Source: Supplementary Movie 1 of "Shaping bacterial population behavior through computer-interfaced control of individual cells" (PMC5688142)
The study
The authors grow Escherichia coli in a microfluidic "mother machine", measure gene expression in single cells by microscopy, and use a computer to send light signals to each cell.

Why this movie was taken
It illustrates the platform in one field of view. Cells grow outwards from the centre in horizontal channels (about 23 µm long), with a mother cell at each closed inner end. Grey: Venus YFP, expressed constitutively. Cyan: Cerulean CFP under the light-regulated CcaSR system. Red and green boxes are the overlaid control image projected onto the cells, not fluorescence: green light is the signal to activate CFP, red to deactivate it. Boxes typically cover the terminal 11 µm or so of a channel. Measurement and stimulation every 6 min. The printed clock runs from -594 to 1560 min; the label reads "Pre-Adapt" in the first frame and "Closed Loop" (light chosen from measured fluorescence) in the last. CFP target levels and exact strain are not stated for this movie. No scale bar.

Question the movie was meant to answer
How do the light signals and CFP fluorescence of individual channels behave over time?

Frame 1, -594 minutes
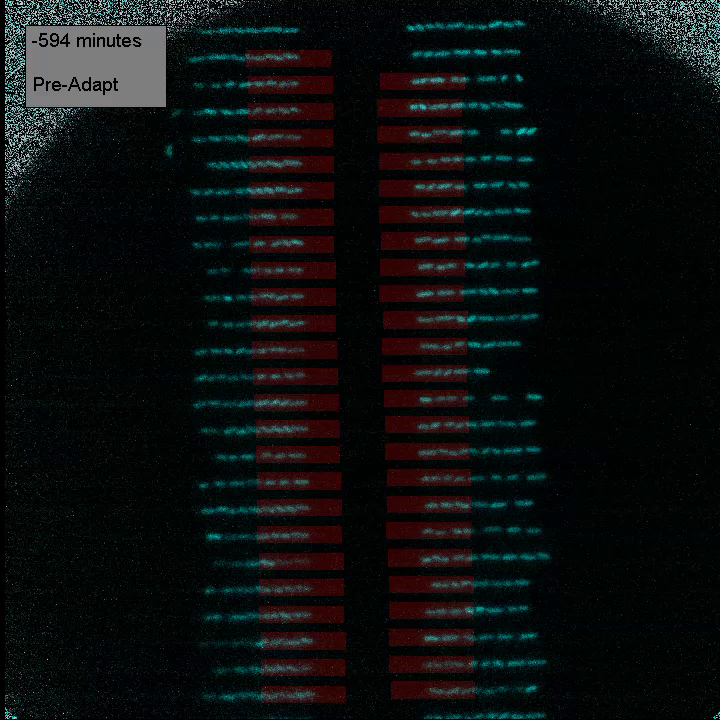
Each channel holds a file of *E. coli* descended from the mother cell trapped at its closed inner end. As the cells grow and divide, they push their daughters outward toward the open end, so each file is a small lineage that the computer can address separately. All cells make Venus constitutively, while Cerulean CFP reports CcaSR. From other work, green light drives the sensor kinase CcaS to phosphorylate CcaR, which switches on the output promoter; red light returns CcaS to its inactive state. CFP is probably stable, so it should fall mainly by dilution as cells grow, making switching off slow and tied to division. The experiment asks whether light chosen from each lineage's own fluorescence can control its CFP despite cell-to-cell variation.

At the start of Pre-Adapt, every stimulated channel receives the deactivating red signal, yet nearly all its cells still carry clear CFP, as do their outer daughters and the few files without a box. This CFP was probably made before the movie began and has not yet been diluted, though leaky expression could contribute. Levels already differ modestly between lineages. Most channels are well filled, with a few short or gapped files. One frame cannot show whether CFP is falling.

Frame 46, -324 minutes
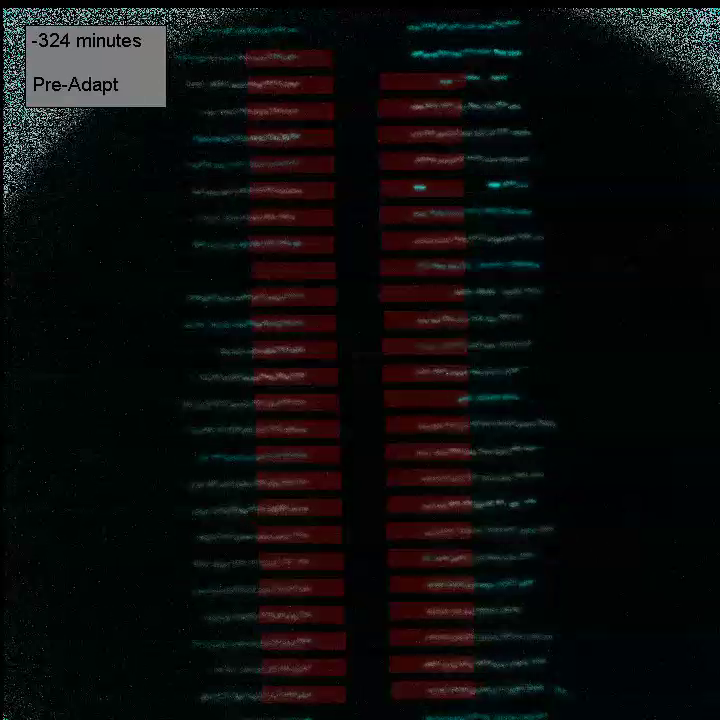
Sustained red light has largely shut off CcaSR output, and growth is clearing the old CFP. Most stimulated lineages now look close to Venus alone. The decline lagged: CFP stayed high for roughly the first 90 minutes, then faded unevenly between lineages, and became widespread by about -366 minutes. That lag probably reflects late-maturing CFP plus the divisions needed to dilute a stable protein. This weakens leaky expression as the main source of the starting signal. Two adjacent files without a box remain strongly CFP-positive, so the loss is tied to red light rather than to time alone.

The exceptions fit dilution. One broken file keeps a bright, isolated mother cell, which has probably stopped growing. In a few lineages the outer daughters carry more CFP than their illuminated relatives, perhaps because they grow more slowly or resume expression beyond the box. One channel has emptied and a few others have lost their inner cells, by lysis or escape, so those lineages can no longer be controlled normally.

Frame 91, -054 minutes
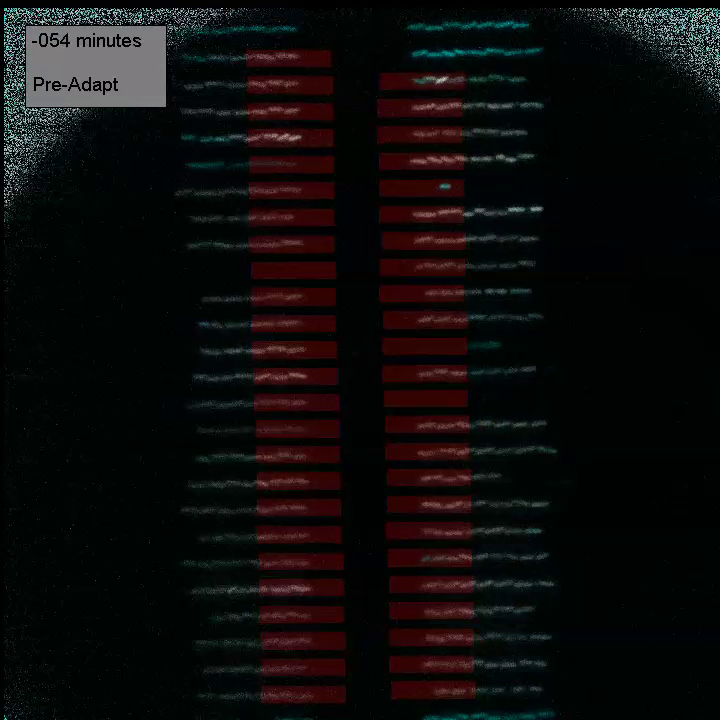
The red-lit lineages have settled at a low CFP baseline, and red light is now holding it there rather than clearing old protein. The last strongly CFP-positive stimulated files lost their signal gradually, mostly by about -100 minutes, leaving mainly Venus. The isolated cell is a natural control: under the same red light it has neither divided nor lost its CFP, although it has drifted outward and its outer neighbours are gone. That strongly favours dilution by growth over degradation.

The full files without a box stay CFP-rich, so if they are growing they must keep making it. In other work, cells kept dark express no more than cells under red (PMC5007438), so imaging light is a likelier activator here than darkness itself. Some outer daughters of low-CFP cells still carry CFP, suggesting that expression resumes beyond the box.

Two more channels have lost their boxed cells, one now empty. In contrast, one lineage has regrown inward, correcting my view that inner-cell loss ends control. Another dims in Venus after about -80 minutes, starting at the closed end and moving outward, as if descendants of a weakly expressing mother were replacing the brighter cells.

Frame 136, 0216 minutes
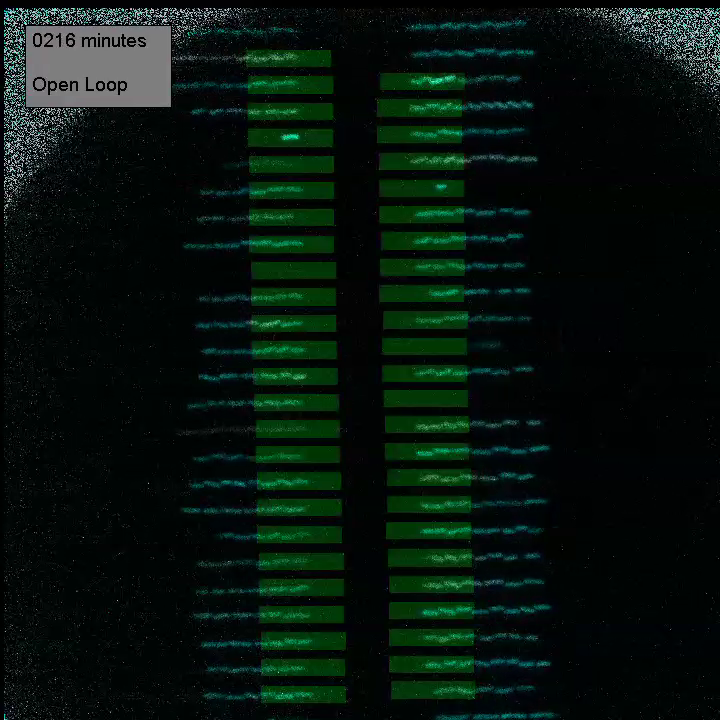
CcaSR is being switched on by pulses of green rather than by steady light, and the lineages are refilling with CFP. Red held until 6 minutes. Green first reached every channel at 12, then alternated with red, often with neighbouring channels receiving opposite commands. Two groups are already distinct: from 12 to 216 minutes one receives 27 greens in 35 updates, the other 20. Empty channels receive the same commands, as expected of a preset, open-loop program.

The lineages integrate these doses. Most files were still mainly Venus at 36 minutes. By about 90, boxed cells in the greener group carried roughly twice the CFP of the other group, and at about 200 they still hold about 1.6 times as much. In other work CcaSR itself switches within minutes, while reporter protein changes over tens of minutes because of maturation and dilution (PMC5007438), which fits this lag. Two files show almost no CFP: one bright in Venus, the other dim in both reporters, so they probably respond or express poorly.

One bright Venus lineage fragmented between 114 and 144 minutes, leaving a single CFP-rich cell. It has since lengthened from about 3.3 to 4.0 µm, so it is growing slowly and holding on to little-diluted CFP.

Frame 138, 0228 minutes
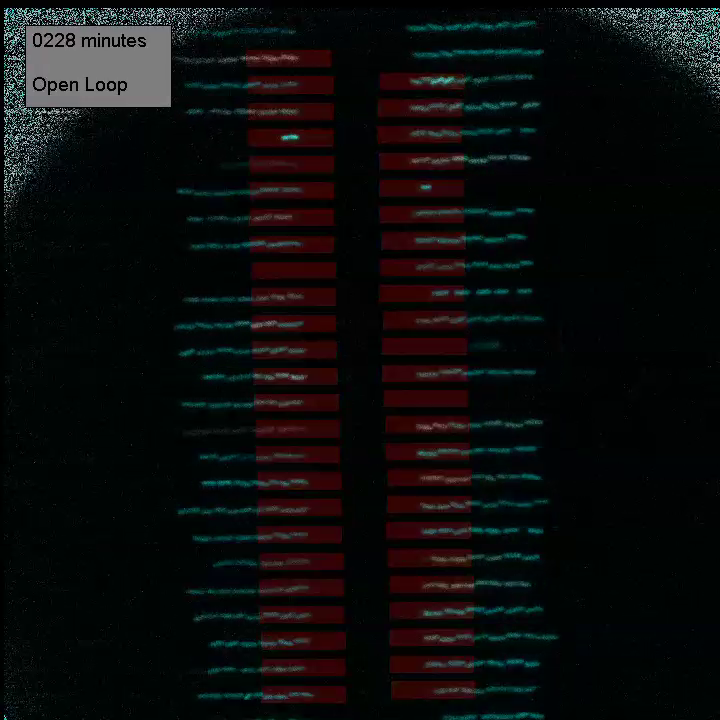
Every addressed lineage is receiving a brief common red pulse, and its CFP has not had time to respond. Green was shared at 216 and 222 minutes, then all channels turn red at 228, including those with no cells. Common reds also came at 42, 186 and 210 minutes without stopping the rise of CFP, so this is another step of the preset program rather than a lasting switch-off. Red should be returning CcaS to its inactive state, but mRNA already made and Cerulean still maturing can carry expression through a few minutes. CFP remains clear in most files, especially in the outer daughters; the change of tint within the boxes is not a loss of reporter.

The means of dilution is active: some files lengthen outward, while others shorten as end daughters are apparently shed. The older lone CFP-rich cell instead slides back about 3 µm toward its closed end, so it is loose rather than pushed by growing neighbours.

One dim file still lacks obvious CFP even in its outer daughters. Its Venus is also weak, so generally poor expression may explain it better than different red exposure.

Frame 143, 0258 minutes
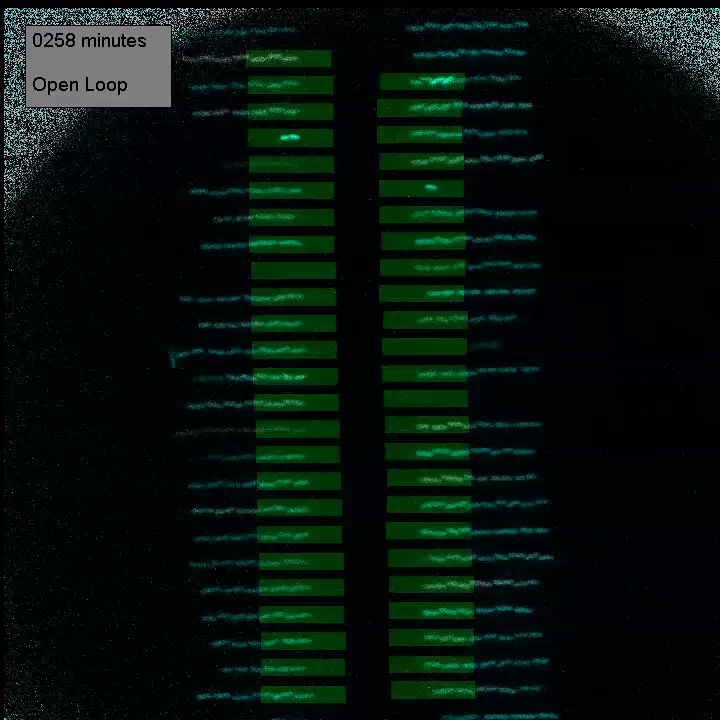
The lineages keep averaging a pulsed light program. After the red at 228 minutes, light reverses at every update except 240, which divides the lineages into alternating red and green channels, while CFP shows no matching swings. Six minutes is probably too short for mRNA, Cerulean maturation and dilution to follow, so output should reflect the fraction of green.

The split update follows the same two preset groups as before, empty channels included. Files assigned red at the split often look more Venus-dominated than their green-assigned neighbours, as their lower green dose predicts, with exceptions. The persistently dim file belongs to the greener group, favouring generally poor expression over extra red.

Growth keeps removing CFP: one end daughter now bends into the flow at its channel mouth, and another leaves, shortening its file. Of the two isolated CFP-rich cells, the older stays compact, while the survivor of the fragmented lineage has lengthened to about 4.4 µm and looks two-lobed, so it is probably approaching division.

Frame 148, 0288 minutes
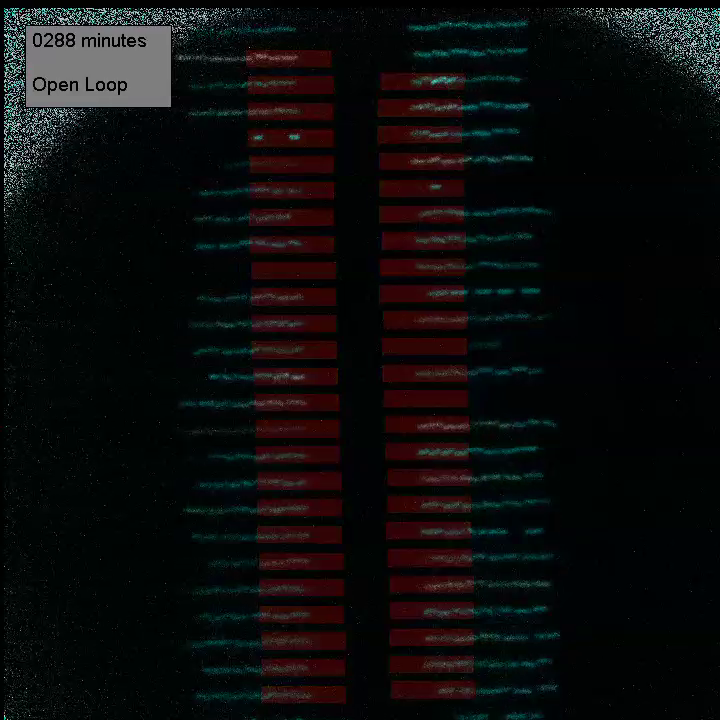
The lineages go on integrating two preset light programs over many pulses. Neighbouring channels receive opposite commands at 264 and again at 270 minutes, share green at 276, split in the original pattern at 282, then share red at 288. Across these updates one group receives more green. Under the common red, many of its files look richer in CFP than their Venus-dominated neighbours, especially in the outer daughters of some, supporting different green doses. No clear CFP swing follows individual pulses, and the grainier final image, which affects unboxed files too, makes a small decline hard to judge.

Growth and outflow continue: the bent end daughter breaks away by 276 minutes and is gone by 282, while some outer daughters separate into spaced cells.

The two-lobed survivor of the fragmented lineage divides between 270 and 276 minutes into cells of about 2.4 and 2.0 µm. The inner one stays at the closed end; the outer drifts a further 4 µm toward the mouth. This follows slow elongation since 144 minutes, so the cell was growing, not arrested. The older lone cell remains single.

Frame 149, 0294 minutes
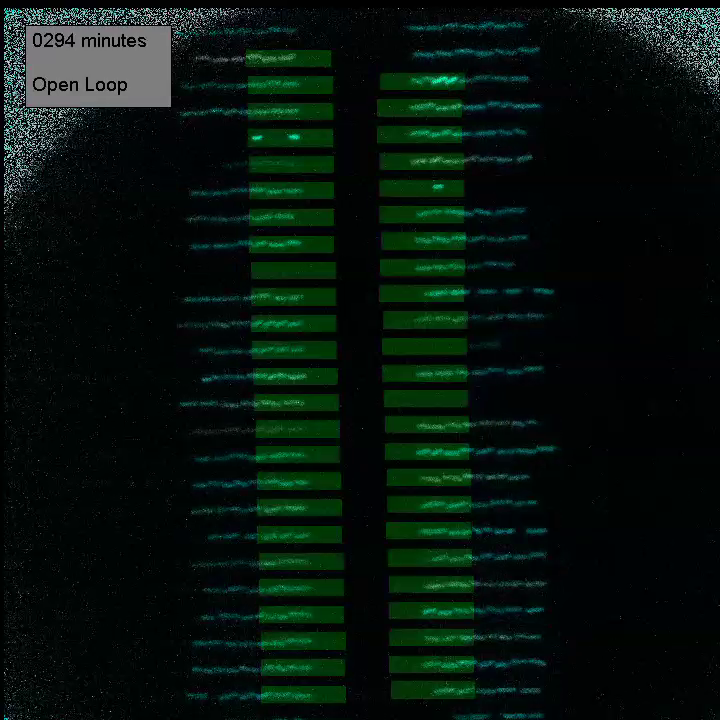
The lineages have just been switched back to green together, but their CFP output has not had time to respond. All channels, including the empty ones, get the activating signal, as a preset program would give. CcaS should begin reactivating within this interval, yet new Cerulean must still be transcribed, translated and matured. The outer daughters, outside the tint, keep about the same CFP, so the stronger look of the boxed cells is not induction.

Growth is what visibly moves on this timescale. Several files extend outward by roughly a tenth of their length while their inner ends stay put, and others shorten abruptly, probably because an end daughter was carried off. One CFP-rich file without a box also extends, which supports my earlier inference that unstimulated cells keep making CFP against dilution.

The newly divided pair and the lone CFP-rich cell show no clear lengthening, but six minutes is too short to detect growth as slow as the pair's parent showed.

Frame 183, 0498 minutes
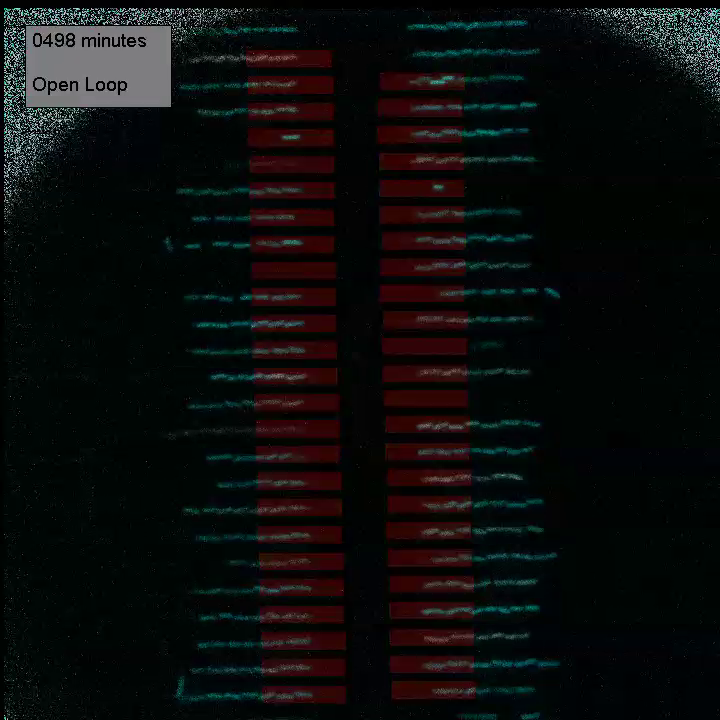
The lineages now hold an intermediate CFP level, with synthesis from green pulses probably balancing dilution by growth. Sustained red in Pre-Adapt eventually cleared most CFP, yet here it persists for over 200 minutes while daughters keep leaving, so the cells must be making more. Common red at 330, 396 and 498 minutes causes no obvious collapse, supporting averaging over pulses.

The same alternating groups return at 360 and 462. Boxed cells of the greener group carry about 1.6 times the CFP of the others, with exceptions; outer daughters differ less, perhaps because expression beyond the box evens them out.

Outflow continues: an unusually long end cell, about 15 µm and perhaps filamentous, protrudes at 360 and is gone by 396. One loose CFP-rich file loses contact with its closed end.

Of the separated pair, the outer cell is lost by 306 minutes. The inner one lengthens from 2.4 to 3.7 µm, sheds another small daughter by 408, about two hours after its last division, and reaches about 4 µm by 498 with dimmer CFP, as growth would dilute it. It is dividing slowly. The older lone cell stays compact.

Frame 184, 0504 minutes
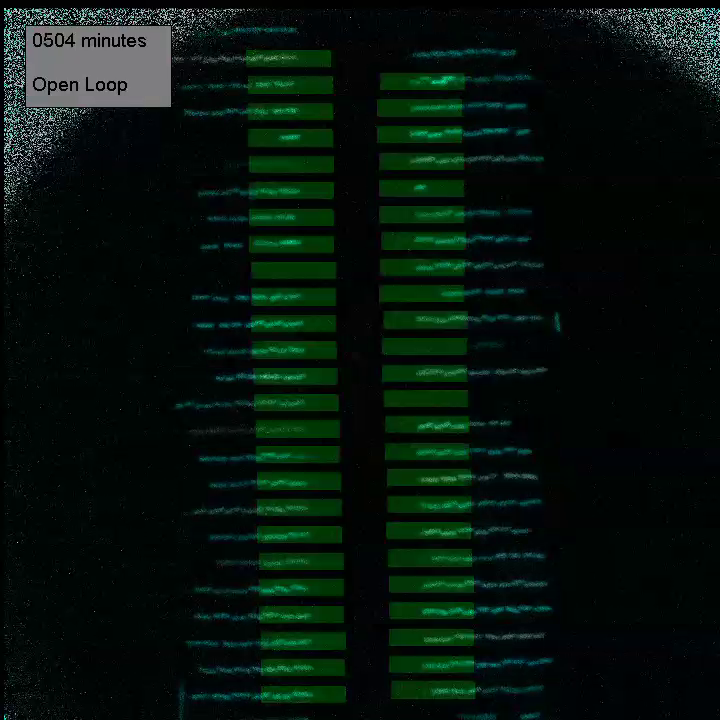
The lineages return to green together, but CcaSR output has had too little time to respond. Any CcaR phosphorylation restarted now must still pass through transcription, translation and Cerulean maturation. Outer daughters show no rise in CFP, and some look slightly more Venus-like, within frame-to-frame variation, so the stronger look inside the boxes is the tint rather than induction.

Growth and outflow act faster. Several files extend outward by about 2 µm while their inner ends hold position. Others shorten abruptly as bent or end daughters disappear at the channel mouths, and one file now has a daughter lying crosswise just outside its mouth, probably turned by the flow. This shedding supports continuing dilution.

One unboxed CFP-rich file is missing entirely, perhaps washed out together, though a dropout in image processing is possible. The compact lone cell slides roughly 4 µm toward its closed end without lengthening. It has shuttled back and forth by such steps for many updates, so it is still loose and probably arrested.

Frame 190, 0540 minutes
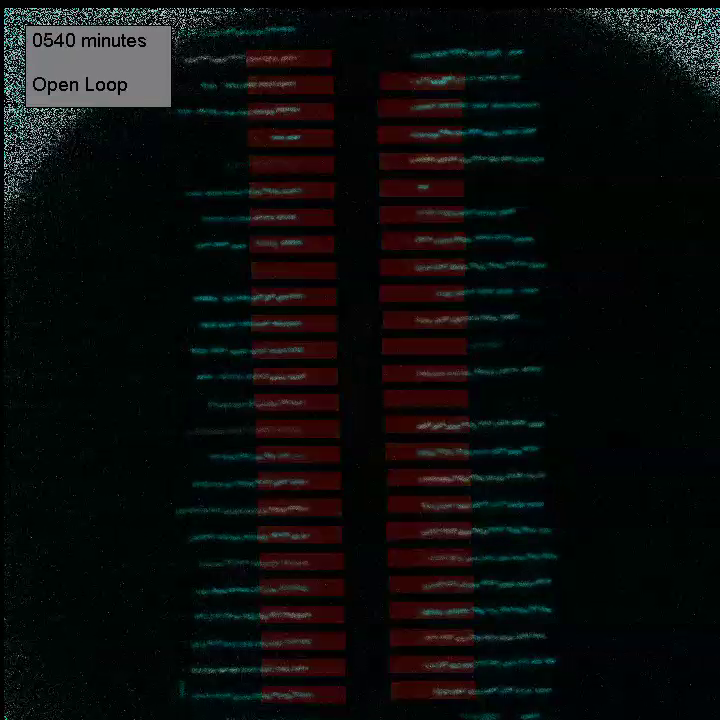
The lineages keep averaging pulsed light, and their intermediate CFP holds through another mixed cycle. All channels share green, then red at 516 minutes, split into the same alternating groups at 522, share green twice and return to red at 540. No sharp CFP change follows any pulse. Under the shared red now, boxed cells of the greener group still tend to be CFP-richer and their neighbours more Venus-like, so the difference probably reflects accumulated green dose. Some outer daughters look richer in CFP than at 504, but this is close to frame-to-frame variation.

Growth keeps diluting: one file extends about 4 µm from a fixed inner end, while others shorten. The crosswise daughter is gone by 522, probably carried off.

The slowly dividing survivor at its closed end has speeded up: it lengthens from about 4.4 to 6.2 µm and now looks two-lobed. That 40% gain in 36 minutes is much faster than its earlier growth, when it needed about two hours between divisions, so it may refound its lineage. The other lone cell stays compact.

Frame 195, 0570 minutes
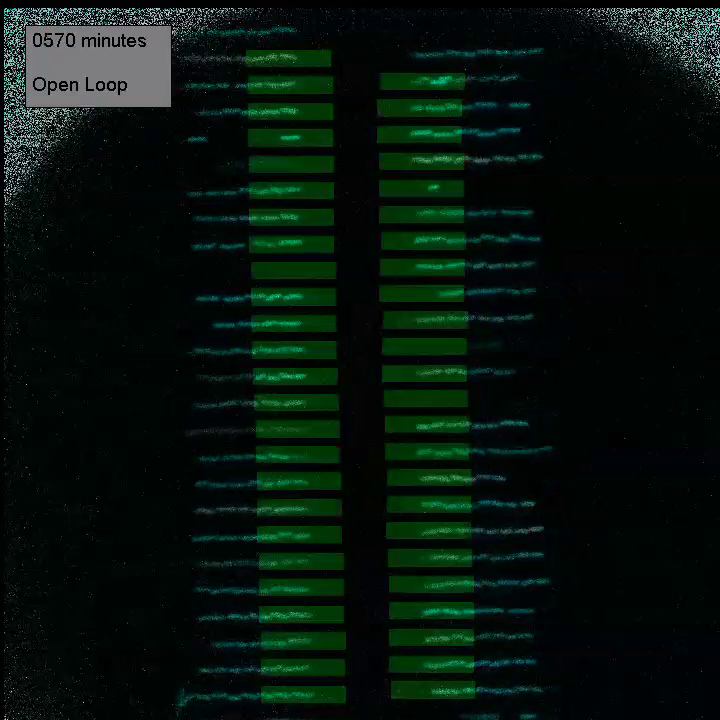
The slowly growing survivor has divided again, now after its much faster growth. Its two lobes are distinct cells by 558 minutes, each about 4 µm long. One stays near the closed end as the new mother, while the other drifts about 14 µm between 564 and 570 to lie near the channel mouth. That jump is too fast for growth pushing, so the daughter is probably loose in the open channel. The other lone cell stays compact and lies about 2.5 µm further outward than at 540, one more swing in its back-and-forth passive movement.

The remaining lineages keep integrating their pulses. After common green at 546, the two groups receive opposite commands that swap twice before green returns at 570; over these updates one group gets four greens and the other three. Boxed CFP shows no swing beyond the changing tint, and outer daughters show no consistent rise. Dilution continues as some files extend while two lose several micrometres of end daughters.

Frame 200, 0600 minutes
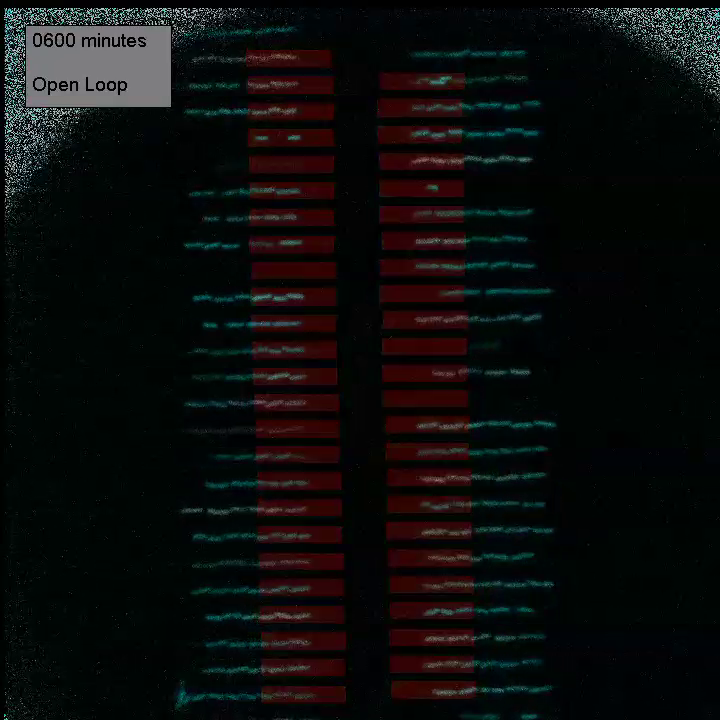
The lineage refounded by the slow-growing survivor is now dividing steadily. Its loose daughter is gone from the mouth by 576 minutes, probably washed out. The mother meanwhile lengthens, looks two-lobed by 582, and by 594 has become two cells, one still near the closed end. This division comes about 36 minutes after the last. Both progeny keep clear CFP, so green pulses are probably replacing what growth dilutes. The other lone cell stays compact.

The remaining lineages hold intermediate CFP as opposite commands swap around common green at 588 minutes and common red returns at 600. One group gets three greens to the other's two, and its boxed cells remain the CFP-richer, by about 1.4 times with overlap, as the longer record of doses predicts. One file extends about 5 µm from a fixed inner end, while others shed daughters. Another slides about 2 µm off its closed end by 588. In one lineage a boxed cell is much dimmer than its bright inner neighbour, possibly losing cytoplasm.

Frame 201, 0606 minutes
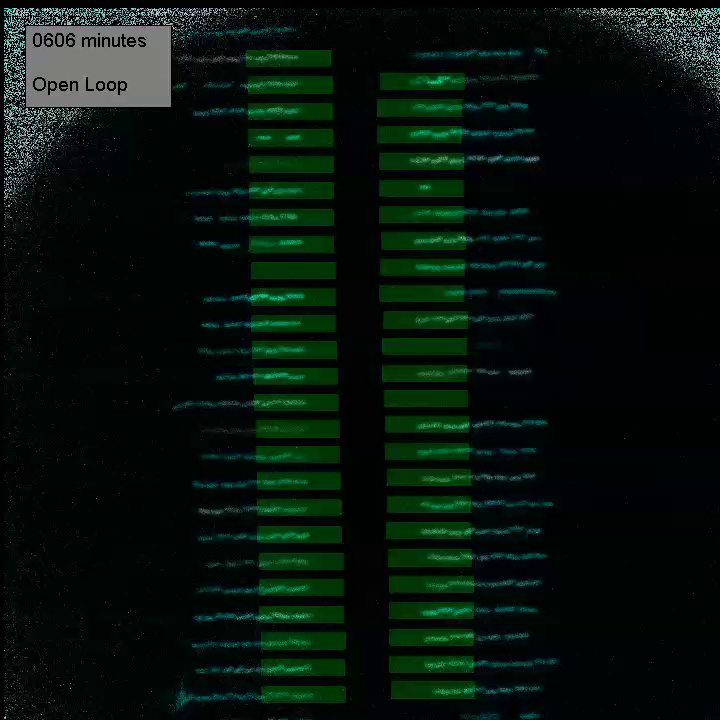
CcaSR is being reactivated by another shared green pulse, but six minutes is too brief for new Cerulean to accumulate. The outer daughters show no consistent CFP rise, so the lineages remain at their averaged, intermediate level; the stronger look of the boxed cells is still tint.

Motion, not expression, is what changes. The file that had slipped off its closed end has now returned: its inner cells move back by 1–2 µm, its outermost cell stays near the mouth, and gaps open between them. Growth would push cells outward, so these cells are probably sliding passively in a loose file. In another file without a mother at its closed end, the gap between inner and outer cells widens. Elsewhere, several files extend by 1–2 µm from fixed inner ends while others lose end daughters, so dilution continues.

Both progeny of the refounded lineage remain and may be lengthening slightly. The compact lone cell slides about 2 µm inward without growing, continuing the back-and-forth movement it makes at most updates. The dim cell beside its bright neighbour has not recovered.

